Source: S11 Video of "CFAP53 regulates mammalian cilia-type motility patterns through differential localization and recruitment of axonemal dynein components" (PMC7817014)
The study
The authors use mutant and reporter mice to ask what the coiled-coil protein CFAP53 and axonemal dynein heavy chains, the motor proteins that power cilia and flagella, do in different types of motile cilia. As part of this they made a mouse lacking the dynein heavy chain DNAH9 by CRISPR deletion of exon 30 and examined its cilia and sperm.

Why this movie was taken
It is the wild-type (Dnah9+/+) control for a matching movie of sperm from a Dnah9-/- male. Single grey-scale panel of mouse sperm; it looks like unlabelled transmitted light, with no fluorescent marker mentioned. Recorded at 200 frames per second (5 ms per frame) and played at 20 frames per second, so about ten times slower than real time; the file has 50 frames, about 0.25 s if every frame was kept. No scale bar or clock is visible in the frames checked, and the medium and temperature for sperm are not stated.

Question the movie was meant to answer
What is the motility of sperm from a Dnah9+/+ male, as a reference for comparison with the mutant?

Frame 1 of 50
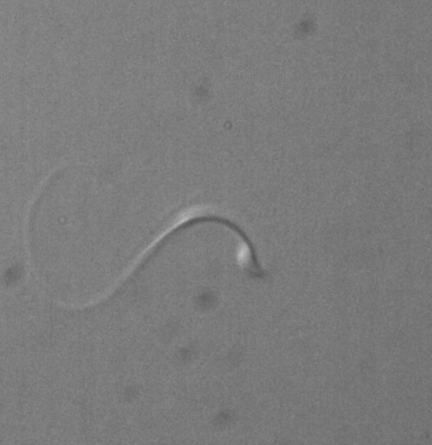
A single mouse sperm is the whole machine here: a head carrying the condensed genome, and one long flagellum that drives it. Inside the flagellum runs a 9+2 axoneme, sheathed by mitochondria in the midpiece and by outer dense fibres and a fibrous sheath farther back. Axonemal dyneins burn ATP to slide neighbouring doublets. Because the doublets are tethered, sliding becomes bending, and alternating activity on opposite sides sends bends from head to tip, pushing the cell forward.

This wild-type male supplies the baseline for asking whether that beat needs DNAH9, an outer-arm heavy chain. In other work, sperm outer arms have been found to rely largely on DNAH8 and DNAH17, so the need for DNAH9 is a real question.

The flagellum is now bent in alternating directions: it arches strongly just behind the head, curves the opposite way farther back, and continues into a faint, wide distal arc. This is the shape expected when dyneins are active on different sides at different levels, though one frame cannot separate a travelling wave from a fixed bend. The distal flagellum is thinner and probably leaves the focal plane, so its faintness need not mean weak bending. The head's hook is not clearly resolved, perhaps because the head is tilted.

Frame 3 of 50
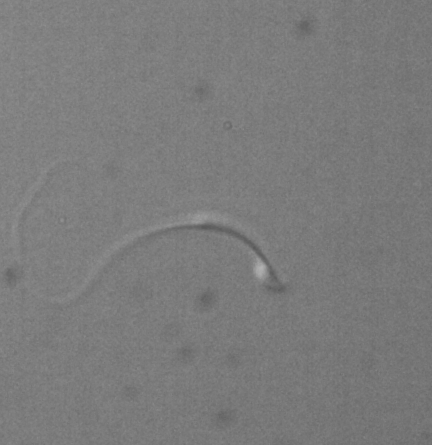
The axoneme is passing its bend tailward, which settles the question left open by the first frame: this is a travelling wave, not a fixed curve. In about 10 ms, if every frame was kept, the tight arch behind the head relaxes while curvature spreads into the previously straighter stretch behind it, and the opposite bend farther back also shifts toward the tip. Probably the dyneins that bent the proximal midpiece are losing the upper hand there, letting doublet sliding reverse near the head while the same sliding direction is taken up by the next segments. Elastic recoil of the stiff midpiece, with its mitochondrial sheath and outer dense fibres, may help it unbend.

As the arch opens, the head swings forward and sideways while the distal arc moves backward. Nearby particles stay almost still, so this is the cell's own movement. Much of the head's advance could be the flagellum lengthening end to end, so net swimming cannot be judged yet.

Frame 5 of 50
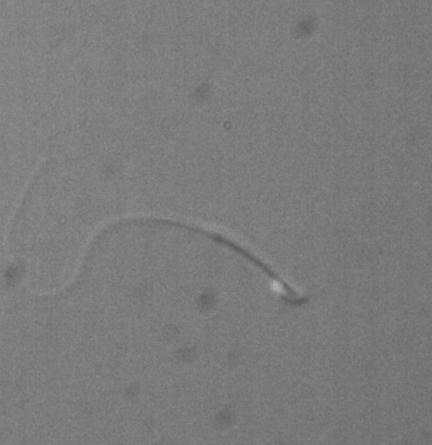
The sperm is handing its bend from the midpiece to the principal piece. The thick midpiece, whose rear end (the annulus region) shows as a step in thickness, has lost most of its curve: it now turns by only about 30°, against about 80° at frame 1. The strongest part of the arch lies well behind that step and has tightened as it moved. The opposite bend farther back has also become tighter. Probably dyneins on one side remain engaged in the principal piece, while sliding in the midpiece is running back toward neutral. The tightening fits the known taper of the outer dense fibres, which leaves the rear flagellum easier to bend, though local dynein activity could also rise.

The midpiece has not yet curved the opposite way, so the next reverse bend has not visibly begun.

As the midpiece opens, it carries the head forward by about a quarter of the midpiece length over about 10 ms, if every frame was kept, while the distal arc is still displaced backward. Net propulsion therefore still needs a full beat to judge. A curved edge at the head is clearer, perhaps because the head has rolled.

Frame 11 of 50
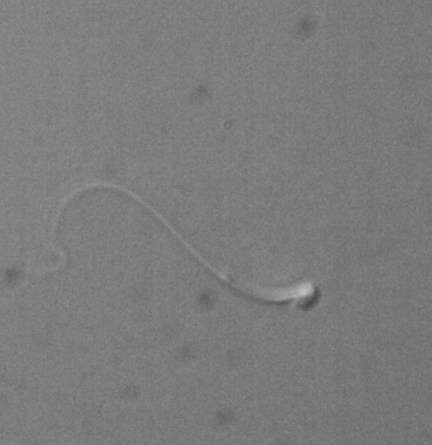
The axoneme has reversed its bend at the head end, starting the second half of the beat. The midpiece first finishes straightening, then curves the opposite way over the last 15 ms or so (if every frame was kept), swinging the head to the other side. Probably dyneins on the opposing doublets have taken over there, while the earlier sliding direction persists farther back. The old arch keeps travelling down the principal piece and now stands well behind the annulus, so two opposite bends share the flagellum. The bend ahead of it has run into the thin distal tail and tightened into a small hook, as expected where stiffening fibres are thin or absent.

The midpiece turns by about 45° in the new direction, little more than half of the arch it carried at frame 1, and the turn is still growing. The half-beat therefore probably lasts longer than the 50 ms elapsed, which puts the beat below 10 per second. The head advances little. Its changed outline and the midpiece's shifting contrast suggest rolling or movement through focus, so the beat is probably not purely planar.

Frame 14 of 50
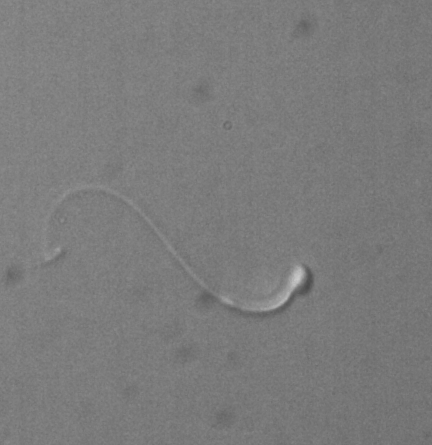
The sperm is still building its reverse bend: over about 15 ms (if every frame was kept) the midpiece curls steadily from a shallow curve into a deep arc, from about 45° to 85°, with curvature now reaching the annulus region. The bend mostly grows before it moves on, probably because dyneins on the newly active side keep sliding doublets against a base that anchors them at the head, so sliding accumulates as curvature. The head swings toward the inside of the bend and slightly backward, while the annulus region swings the other way. Some of the earlier forward gain is thus lost, as expected when bending shortens the cell end to end.

The old arch creeps tailward, and the distal hook narrows to a sharp corner, possibly a loop turning edge-on rather than a true kink.

If frame 1 was near the first arch's peak, the half-beat is at least 65 ms, or below about 8 beats per second.

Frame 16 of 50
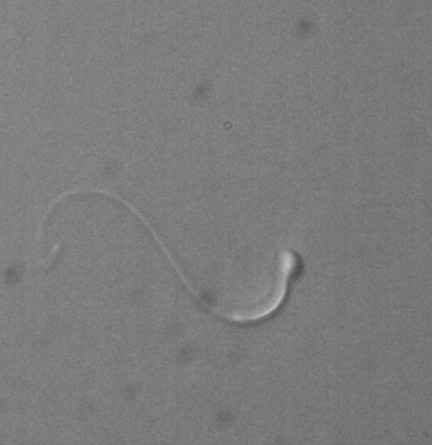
The reverse bend has begun to spread out of the midpiece into the principal piece while still gaining total angle. Over about 10 ms (if every frame was kept), the head-to-annulus span hardly changes, but the midpiece pivots: the head swings inward and back while the annulus swings the opposite way. Total bend grows by about 35°, nearly all of it in the rear half of the midpiece and just behind the annulus, while the front half adds almost nothing. Probably, dynein-driven sliding is now being taken up by more posterior segments as curvature near the base levels off, perhaps because the stiff midpiece resists further bending.

The old arch continues tailward and its rear limb shifts outward. The sharp distal corner has become a faint, rounder turn, which favours a loop passing through focus over a true kink.

The bend within the midpiece has reached about 105°, and its growth slows in the last frame, so basal bending may be near its peak about 75 ms after frame 1.

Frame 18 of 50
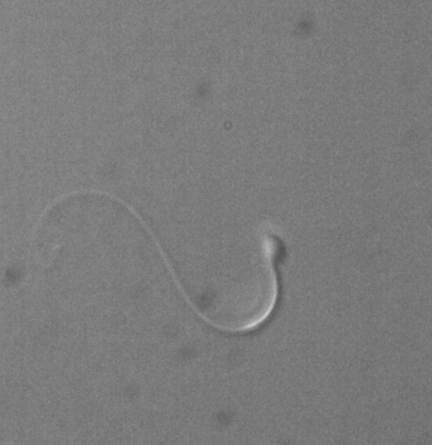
The sperm keeps deepening its reverse bend while passing it into the principal piece, and still has not switched direction at the head. The cell now makes a deep J: total bend grows by nearly 30° in about 10 ms (if every frame was kept), mostly around and behind the annulus, while the stretch just behind the head straightens. Probably the same side's dyneins are still driving sliding in more posterior segments, while the near-head midpiece unbends passively. Straightening there could precede the next reversal, but no opposite curve has formed.

The midpiece again pivots, carrying the head inward and back past nearly stationary particles, while the bend's base pushes outward. This recoil stroke costs forward position, so a full cycle is still needed to judge swimming.

The old arch's rear limb keeps moving outward and the tail tip fades, probably out of focus. Bending within the midpiece itself has stopped growing, at about 100°, so the extra angle reflects spread down the flagellum rather than a longer build-up at the base. The half-beat cannot be timed until the base reverses.

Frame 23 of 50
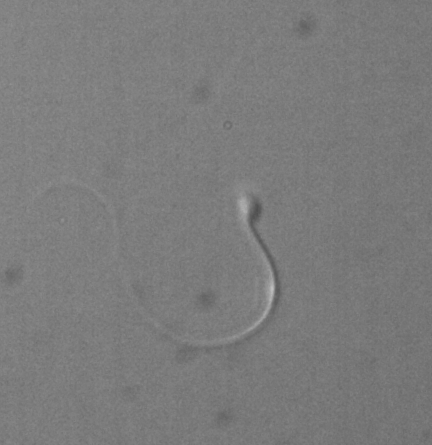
The sperm is passing its reverse bend into the principal piece while the head end begins to switch back. Over about 25 ms (if every frame was kept), the near-head midpiece straightens obliquely, and in the last 5–10 ms a slight opposite curve appears at the neck. Probably the first side's dyneins are regaining the upper hand there, while sliding in the old direction persists behind; a rolling head could exaggerate this curve.

Farther back, the bend widens into a broad U and gains about another 40°, and the old arch ahead of it moves tailward. The head's inward swing slows and stops, and it then advances along its own axis, covering about half a midpiece length overall, while the U's base pushes the other way. That is recoil and extension, not yet proven swimming.

Onset of reversal near the head, around frame 8 and again around frame 22, gives a half-beat near 70 ms, provisionally about 7 beats per second. The distal tail fades, probably by leaving focus.

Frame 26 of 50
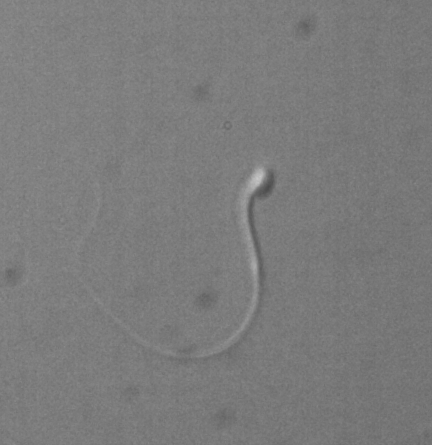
The sperm has committed to its next half-beat: the slight opposite curve at the neck grows steadily over about 15 ms (if every frame was kept) into a clear bend spreading into the front of the midpiece. This progression makes a real reversal more likely than an effect of head rolling, although the head's outline is still changing. Probably the dyneins that made the first bend are again driving sliding near the base, while the opposing side's sliding persists farther back, so the flagellum carries both bends as an S.

The midpiece now pivots opposite to its earlier swing, with the head moving outward as the annulus region moves inward, and the two advance together by about a third of the midpiece length. Meanwhile, the U runs farther down the principal piece and its base shifts backward by about half as much, so part of this advance is still the cell extending. The old arch has nearly run out into the thin distal tail, leaving a faint shallow curve; loss of focus may hide the rest.

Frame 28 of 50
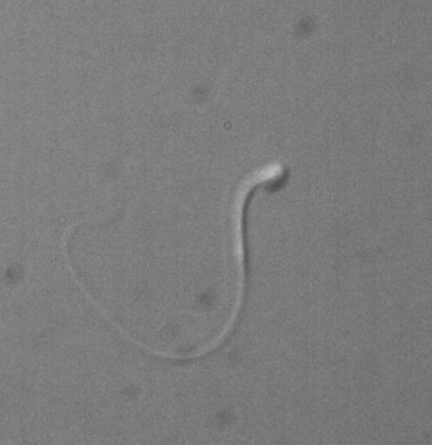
The sperm is strengthening its new bend at the head end and extending it along the midpiece. The angle between head and midpiece grows from roughly 40° to 60° in about 10 ms (if every frame was kept), and curvature spreads from the neck into the front midpiece. The newly engaged dyneins are probably building sliding there. The rear midpiece and the stretch behind the annulus straighten as the U retreats down the principal piece, so the older sliding direction is probably being cancelled progressively tailward. The head swings sideways and advances only slightly, while the annulus shifts the opposite way.

Near the tip, the thin tail folds into a hook curving the same way as the U, so this is not the old arch. The limb in front of it moves outward while the tip trails inward, suggesting that viscous drag is bending a flexible tail end, though local dynein activity could contribute. The old arch has all but disappeared, although the very tip is faint.

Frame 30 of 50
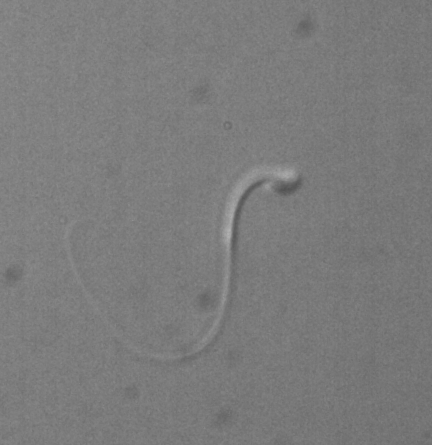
The sperm is turning its new bend from a tight neck curve into an arch spanning most of the midpiece. Over about 10 ms (if every frame was kept), the angle between head and rear midpiece grows from roughly 60° to 90°, and curvature spreads almost to the annulus. Probably the newly engaged dyneins are still adding sliding near the base while more posterior segments join in. The head turns across the line of the midpiece and moves mostly sideways, while the annulus region swings the other way, so this step is largely recoil with little forward travel.

The front of the principal piece straightens as the U moves tailward. The tip hook fades, probably by leaving focus, so its unbending cannot be judged.

The cell again approaches the S shape of frame 1, about 145 ms earlier, which supports a beat near 7 per second. This arch is still growing, however, whereas the first was about to relax, so the full cycle may be somewhat longer.

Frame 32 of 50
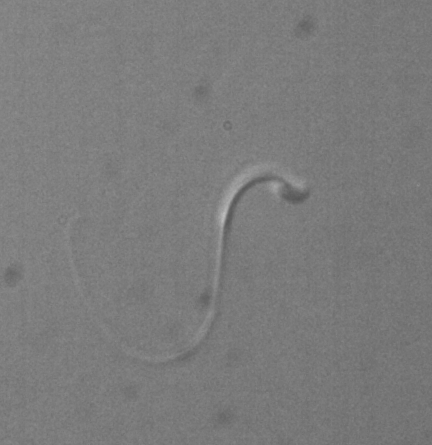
The sperm is deepening its new arch and filling the whole midpiece with it, while the older U keeps running toward the tail. Over about 10 ms (if every frame was kept), the turn from the rear midpiece to the head grows by roughly 20–30°, past a right angle. Curvature is now shared along the midpiece up to the annulus, so the newly dominant dyneins are probably still adding sliding there, with the outer dense fibres and mitochondrial sheath spreading the bend into a smooth arc.

The head now swings toward the inside of the arch and slightly backward, as it did in the opposite bend, while the annulus is drawn forward and outward. This is again recoil rather than forward travel. Between the two bends the front principal piece is straight, consistent with older sliding being cancelled there, and the U's base shifts backward. The distal limb moves outward but is faint.

At 155 ms after frame 1 the arch is still growing, so the beat may be slightly slower than 7 per second.

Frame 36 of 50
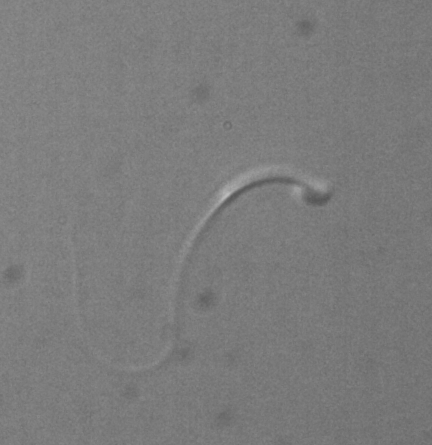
The sperm has finished building this arch and is now handing it from the midpiece to the principal piece. For about 10 ms (if every frame was kept), the head still swings inward and the arch deepens slightly, to about 100° of turn within the midpiece. Over the next 10 ms the midpiece opens to about 70°, and curvature spreads past the annulus into the previously straight front of the principal piece. Probably dynein-driven sliding is relaxing near the base while the same sliding direction engages farther back. The opening, at about 3° per millisecond, is faster than the build-up, which averaged about 2° per millisecond, so elastic recoil of the stiff midpiece may contribute, though normal travel of the bend could account for much of it.

The head moves forward and slightly outward as the front principal piece swings back past stationary particles, so the cell is again partly just extending. The old U narrows as it moves tailward, perhaps squeezed by its front limb swinging toward the distal one.

This handover repeats that of frames 1–3 about 165–170 ms later, so the beat is roughly 6 per second.

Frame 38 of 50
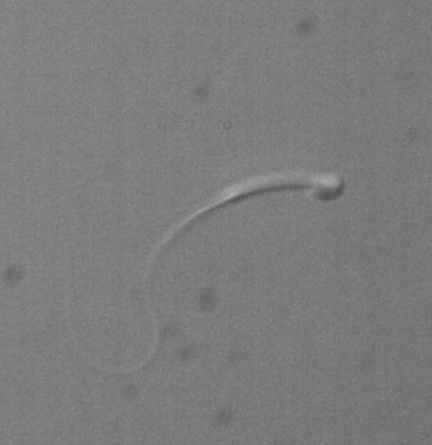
The sperm is carrying its arch out of the midpiece and into the principal piece, continuing the handover without yet starting a new bend at the neck. In about 10 ms (if every frame was kept), the midpiece loses more than half its curvature, while the stretch behind the annulus bends more strongly. Probably sliding near the base is returning toward neutral as the same dynein side engages farther back. Because one region straightens while its neighbour bends, this is more than passive recoil of the whole flagellum, though recoil may still speed the midpiece's opening.

The annulus region hardly moves and acts as a pivot: the head goes forward and outward by about a seventh of the midpiece length, while the front principal piece sweeps backward. The old U narrows further as that limb swings in, and its base shifts rearward.

This shape resembles the one described around frames 4–5, so the cycle still fits roughly 6 beats per second, and the beat is repeating in form.

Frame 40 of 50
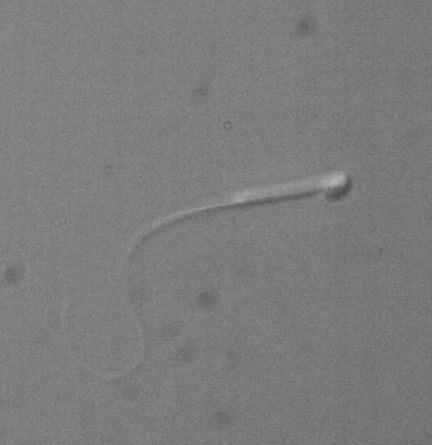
The sperm has finished moving its arch out of the midpiece and into the principal piece. Over about 10 ms (if every frame was kept), the midpiece loses the last of its curve and becomes straight, while the arch moves well behind the annulus. Sliding near the base has probably returned close to neutral, with the same dynein side still engaged farther back, where thinner outer dense fibres permit tighter curvature.

The annulus no longer acts as a pivot: it advances with the head by about a tenth of the midpiece length, while the arch and the old U shift backward. This is still largely extension.

The midpiece was last straight in this phase at about frames 7–8, so the cycle takes about 160–165 ms, or 6 beats per second. No opposite neck bend has appeared, so at the neck this half-beat has lasted about 90 ms since the reversal near frame 22, against roughly 70 ms for the previous one. Over the whole midpiece, however, net curvature changed sign near frames 8 and 24 and is now zero again, which makes both halves about 80 ms. The difference at the neck is therefore not clear evidence of unequal half-beats.

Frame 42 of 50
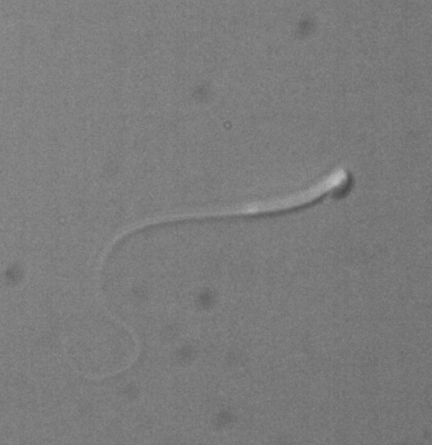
The axoneme has reversed its bend at the head end, completing one full beat since the similar reversal near frame 8. Over about 10 ms (if every frame was kept), the straight midpiece first curves slightly the opposite way, then gains roughly 25–30° of bend, spread over its front half and more rather than confined to the neck. Probably the opposing doublets' dyneins are now driving sliding there. Farther back, the old arch keeps moving tailward and the stretch behind the annulus straightens, so the earlier sliding direction persists distally.

The head turns but hardly advances. The annulus moves mostly sideways by roughly a sixth of the midpiece length, so the extension phase has given way to shortening by bending. The distal limb of the old U fades, probably by leaving focus.

Onset to onset, the cycle takes about 165 ms, or 6 beats per second. The two reversals differ in how they spread more than in their timing. This one appears along almost the whole midpiece within about 5 ms, and that of frames 7–9 within about 10 ms, whereas the opposite one needed about 30 ms to pass from the neck (frames 21–22) to the annulus (frame 27).

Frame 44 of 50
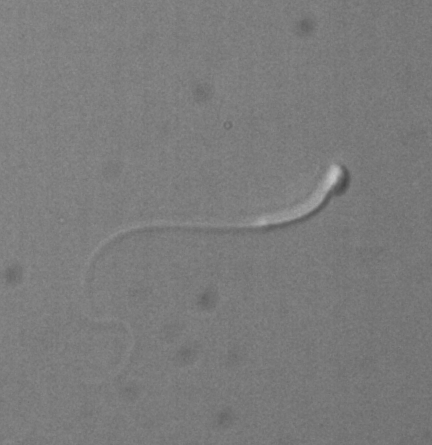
The sperm is building its reverse bend at the base while the previous arch runs on toward the tip. In about 10 ms (if every frame was kept), bending across the midpiece roughly doubles, from about 25–30° to 50–60°, and is strongest in its front half. Probably the newly engaged dyneins keep adding sliding there. The head turns inward and slips slightly backward, while the annulus moves outward and forward by about a sixth of the midpiece length. This is again recoil that shortens the cell, not forward travel.

The front principal piece is now almost straight, so the older sliding there has probably been cancelled, while the arch behind it moves tailward and closes toward a U. The bend ahead of the arch tightens into a small hook in the thin tail, although its faintness limits the reading. This arrangement matches the one described at frame 11, about 165 ms earlier, supporting a repeating beat near 6 per second.

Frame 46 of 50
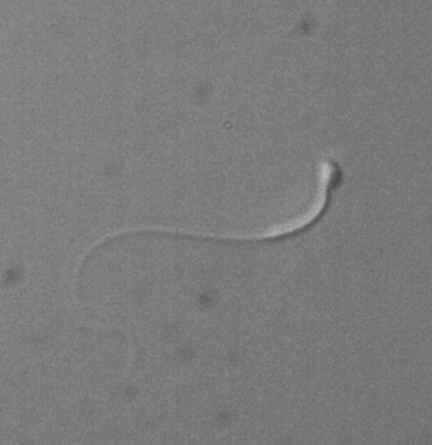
The sperm is deepening its reverse bend and letting it reach the annulus while the previous arch moves on. Over about 10 ms (if every frame was kept), the midpiece's turn grows from about 50° to 70–75°, and the stretch just behind the annulus, almost straight before, now curves the same way. Probably the dyneins now dominant near the base are still adding sliding, while the segments behind begin to share it, so bend growth and the start of propagation overlap.

The head swings inward and slightly back by about a tenth of the midpiece length, while the annulus moves outward and forward, so the cell again shortens and recoils rather than gaining ground.

The old arch shifts tailward, pushing its outer side backward. The bend ahead of it is still present in the thin tail and is opening, its free end swinging from a forward-closed loop to trail behind the cell, as expected when a bend runs out at the tip. The same stage of basal bending was reached around frames 12–14, so the beat is still repeating at about 6 per second.

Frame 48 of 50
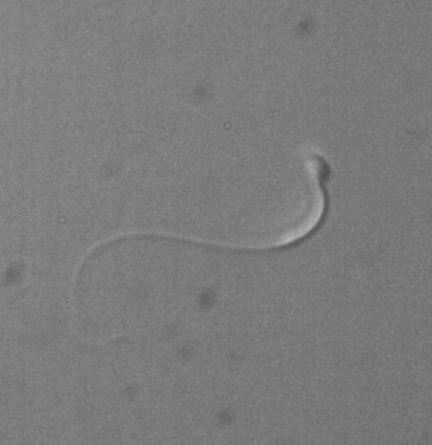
The sperm is passing its reverse bend across the annulus while still deepening it. Over about 10 ms (if every frame was kept), the turn from the front principal piece to the head grows by roughly 25–30°, past a right angle, with most of the gain in the midpiece and some behind the annulus. The dyneins now dominant near the base are probably still adding sliding, with more posterior segments joining them.

The midpiece also pivots: the head swings inward by nearly a fifth of its length, while the annulus moves outward and forward by a similar amount. This is again recoil, not swimming. The same overlap of growth and spread was described for frames 14–16, so the beat still repeats at about 6 per second.

The old arch creeps tailward, and its curvature now reaches the thin tail, which turns inward. The opposite hook ahead of it shrinks to a slight curl at the tip, so that bend has nearly run off the end of the flagellum, although some of the tip may also be out of focus.

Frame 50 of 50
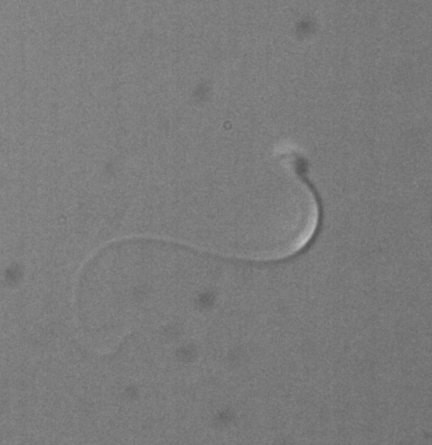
The sperm ends the movie still deepening its reverse bend while passing it into the principal piece. Over about 10 ms (if every frame was kept), the total turn grows by roughly another 25–30°, mostly around and behind the annulus, while the midpiece nearest the head straightens slightly. Probably the same side's dyneins keep driving sliding farther back as the base levels off. The midpiece pivots: the head swings inward by about a fifth of midpiece length and the bend's base pushes outward, so this is again recoil. A changing head outline fits tilt or rolling.

Farther back, the old arch now carries the faint thin tail around into a U, with the end pointing forward.

This repeats the sequence of frames 16–18, supporting about 6 beats per second over roughly one and a half cycles. The wild-type reference is thus a regular, large-amplitude travelling wave in one sperm. Net swimming speed remains unmeasured, and DNAH9's contribution can only come from the mutant.

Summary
The sperm swims by sending bends from head to tail tip. Axonemal dyneins, known from other work to slide neighbouring doublets, probably gain the upper hand alternately on opposing sides; sliding itself is not visible here. Times assume every frame was kept.

At frame 1 (0 ms) the midpiece carries a strong arch, which is moving into the principal piece by frame 5 (20 ms). An opposite bend starts near the head at about frame 8 (35 ms), peaks within the midpiece at frames 16–18 (75–85 ms, about 100°) and moves tailward. The first direction returns at the neck near frame 22 (105 ms), fills the midpiece by frames 30–34 (145–165 ms, again about 100°) and leaves it straight at frame 40 (195 ms). A second reversal near frame 41 (200 ms) deepens until frame 50 (245 ms).

One full cycle takes about 165 ms, near 6 beats per second. Much of the head's motion is recoil and end-to-end extension, but the whole cell also moves and turns between similar phases.

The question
This Dnah9+/+ sperm is motile: its flagellum makes regular, large, travelling bends at about 6 beats per second. Frames 1–5 show tailward propagation, frames 8–18 the reversal, and frames 41–50 its repetition. Shapes 33 frames (165 ms) apart match closely, for example frames 16 and 49. Between such pairs the front two-thirds of the cell moves forward by roughly a third to three-quarters of a midpiece length and also rotates, so there is some net displacement per beat.

The movie answers the question partly. It clearly shows a wild-type waveform, but from one cell over about one and a half beats, with no scale bar. It cannot give a population speed, progressive fraction or variability, and says nothing alone about whether sperm need DNAH9.

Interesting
1. The cell turns between beats, by about 40° per cycle toward the inside of the reverse bend. The beat is asymmetric: averaged over a cycle, the front half of the flagellum keeps a curve of about 35° in that same direction, mostly from behind the mid-midpiece. In other work, mouse sperm that do not roll swim in circles set by this kind of asymmetry (PMC4354980). I am fairly sure of the turn and the mean curve, less of the link between them; a nearby surface could contribute. Longer tracks with head orientation recorded would test it.

2. The two reversals spread differently. Timed over the whole midpiece, both half-beats last about 80 ms. But the first-direction bend starts at the neck and takes about 30 ms to reach the annulus (frames 21–27), whereas the reverse bend appears along the midpiece within about 5–10 ms (frames 7–9 and 40–41). The opposing dynein sets or their regulation may differ, for example through calcium, or passive structures may be asymmetric; head rolling could also distort the neck region. Confidence is moderate for the pattern, low for the cause. Many cells filmed for many beats, with calcium varied, would test it.

3. The midpiece unbends at about the same rate in both directions, losing about 100° in about 30 ms (frames 18–24 and 34–40), while building took about 40 ms for the reverse bend and 50 ms for the arch. Elastic recoil of the midpiece may assist dynein switching, but steady travel of the bend could explain most of this. The difference is modest and the mechanism a guess. Stiffness measurements on demembranated sperm, with ATP or viscosity varied, could separate recoil from active force.

